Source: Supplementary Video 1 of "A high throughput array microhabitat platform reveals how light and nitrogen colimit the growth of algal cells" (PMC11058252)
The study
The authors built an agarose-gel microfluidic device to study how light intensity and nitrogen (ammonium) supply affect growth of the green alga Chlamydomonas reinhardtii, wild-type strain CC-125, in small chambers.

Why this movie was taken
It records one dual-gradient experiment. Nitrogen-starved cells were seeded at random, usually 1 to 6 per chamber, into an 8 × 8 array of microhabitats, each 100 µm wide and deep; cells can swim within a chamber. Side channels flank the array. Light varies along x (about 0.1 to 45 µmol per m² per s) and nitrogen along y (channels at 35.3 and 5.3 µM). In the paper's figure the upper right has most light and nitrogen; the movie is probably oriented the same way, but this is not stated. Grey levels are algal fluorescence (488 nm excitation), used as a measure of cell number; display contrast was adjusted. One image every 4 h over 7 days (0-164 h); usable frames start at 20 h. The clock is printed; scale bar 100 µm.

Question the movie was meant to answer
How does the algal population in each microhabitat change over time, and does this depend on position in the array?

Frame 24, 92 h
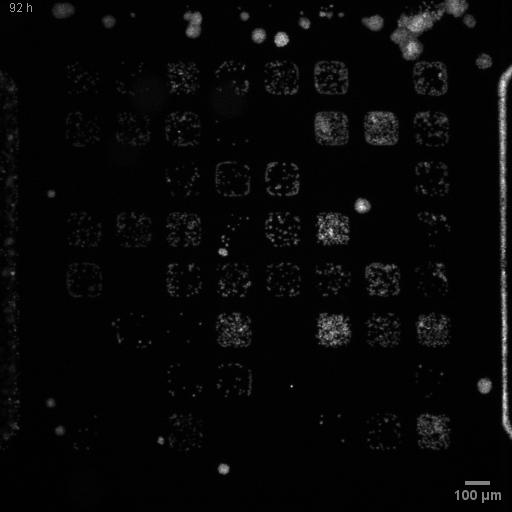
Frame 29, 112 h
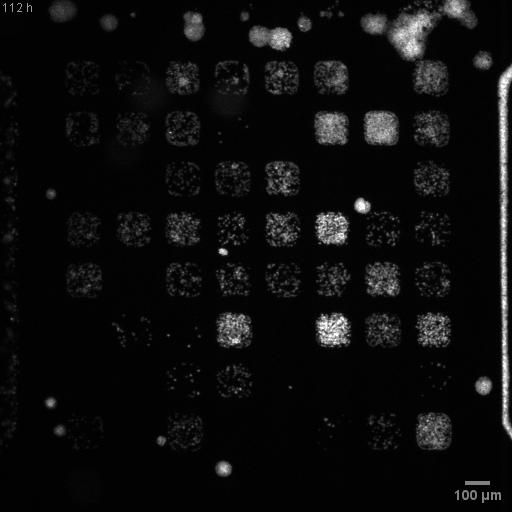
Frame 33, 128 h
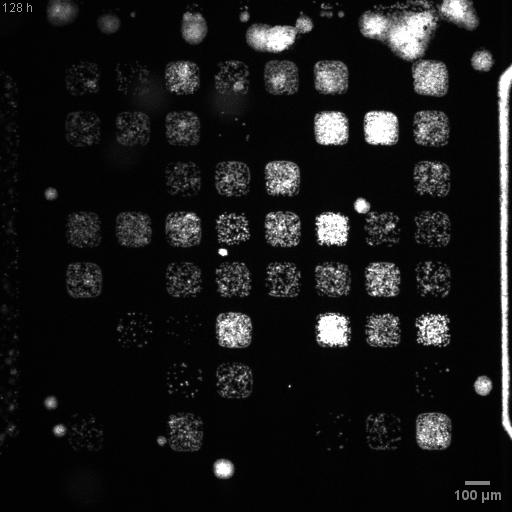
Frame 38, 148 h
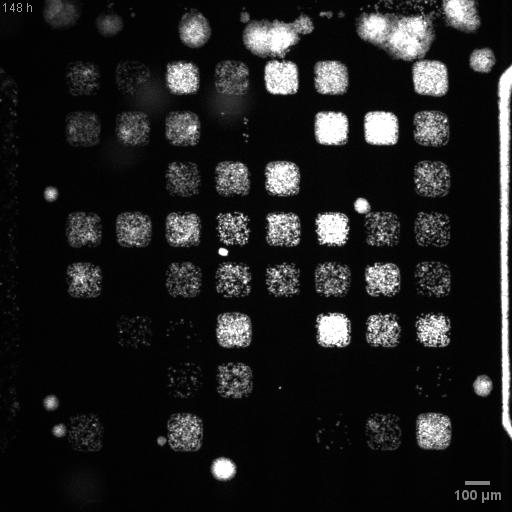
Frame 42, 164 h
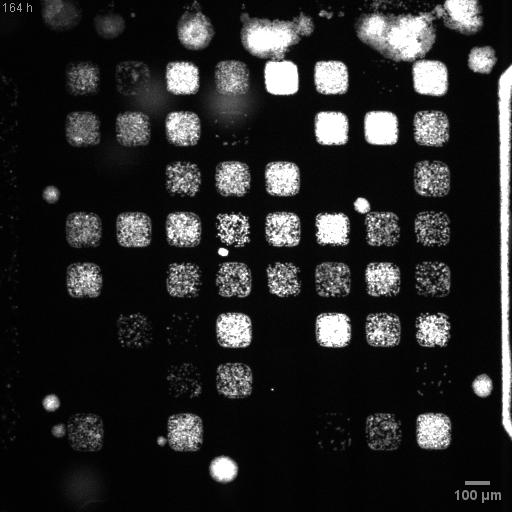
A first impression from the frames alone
Trapped colonies seed empty chambers through the gel. Seen: chambers empty for days gain cells at about 80 h, 96 h and 160 h. Each time several cells arrive together, at the side nearest a trapped colony. Inference: a growing colony splits the gel or opens the gel-glass seam and releases motile daughters. The founding generation would then not be fixed at seeding, as the array design assumes. A colony trapped for days would also be a reservoir from which swimmers re-emerge.

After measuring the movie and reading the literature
Trapped algal colonies leak into empty chambers
In 3 of 17 initially empty chambers, algae appeared days late beside a colony stuck in the gel, a contamination route the authors state in their Methods and removed from their analysis.

Chlamydomonas cells seeded into this agarose device do not all land in chambers. Some stay in the gel between them and divide into compact colonies. The first reader proposed that such colonies later seed empty chambers. The main event is real, but one detail is weak and the mechanism is untested.

No test in this file can identify where the cells came from: there is no strain label, z-stack, fast imaging or second movie. What can be seen is as follows. Seventeen of 64 chambers show no cell in the first 19 frames, and three later fill. The chamber in row 4, column 4 gains four cells at 80 h beside a small colony. The one in row 4, column 7 is empty at 92 h and holds 16-18 cells at 96 h, just as a colony closes to within 1.5 px of it. The one in row 1, column 7 fills gradually from about 152-156 h under a merged colony mass. Earlier frames show no founder in any of the three. They are among the four empties nearest an in-focus colony, about 0.006 by chance, a test chosen after seeing the data.

Several measurements go against a simple story. Cells lie nearer the colony than chance clearly in only 3 of 13 chamber-frames, and not significantly at first arrival in any chamber. A sudden burst is clear in one of three. The row 4, column 4 colony was not closing its gap when cells appeared, and an empty chamber 6-7 px from the other colony stayed empty.

One occupied chamber supports the route: a plume of cells runs from a colony to the wall of row 1, column 5 at 132-144 h, and its brightness then rises 3.2-fold, the highest of 36 occupied chambers (median 1.67). That is one case, not a rule. Whether colonies stop enlarging after contact is unclear, because one control colony also slowed.

A crack, wall rupture or gel-glass seam would look alike here, and swimming was not tracked.

The source paper already says this. Its Methods state that chambers into which gel-trapped cells grew were omitted. The concern that founders are not fixed at seeding is thus real, known and handled, though numbers and times are not given. Main figures and supplement add no account of it. Related work shows gel-confined Chlamydomonas keep flagella and swim once freed, and bacterial colonies push into agarose.

Verdict: a mostly true observation, already in the paper; new only are the timings for three chambers.

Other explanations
1. Hidden founder dividing in the chamber: for, chambers are 100 µm deep and near-side bias is weak; against, (4,7) goes from 0 to 16-18 spots in 4 h and projections are empty. Less strongly excluded in (4,4) and (1,7), which fill gradually. About 4%. 2. Swimmers from another chamber or channel through a lifted seal: for, local gel lifting is reported in similar gels; against, 14 of 17 empties stay empty, many beside dense chambers. About 4% as sole source. 3. Display, threshold or compression artefact: discrete cells fill (4,4) and (4,7), under 1%; (1,7) is faint, about 5%. 4. Route out of the colony: crack or wall rupture versus a local gel-glass seam cannot be told apart here. Swimming versus being pushed is also undecided; wide spread within 4 h favours swimming.

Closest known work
PMC11058252 (opened): nearest, same experiment; states that gel-trapped cells grow into microhabitats and excludes them. Left as new: only times, gaps and counts for three chambers. PMC12306439 (opened, passages): C. reinhardtii microcolonies under 0.5-3% agarose pads; cells keep flagella and swim when the gel is removed; local lifting gave transient swimming, treated as artefact. Same: a confined colony can yield swimmers; differs: no empty chamber invaded. PMC4208374 (opened, passages): growing E. coli microcolonies push into agarose, with a drop in area growth rate; differs: bacteria, no chamber. PMC11638089 (not opened, search result): daughter-cell hatching.

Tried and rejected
Near-side arrival as a general rule: mostly not significant at first arrival. Burst arrival as a general rule: clear in 1 of 3 chambers, (4,7). (3,2) as a fourth filled chamber: rejected. (2,4) as a late arrival: holds cells from frame 1. (8,3) as fed by colony G: seeded from the start, though its brightness rise is second highest at 2.41. A simple distance threshold: (3,7) stays empty. Nearest-colony table has a floor near 3.5 px from masking. For (1,5) a single interval is less clear: frame 34-36 it is second of 36 (1.60, against 1.63 for (5,1)), 36-38 first (1.93), and 31-35 not in the top five.

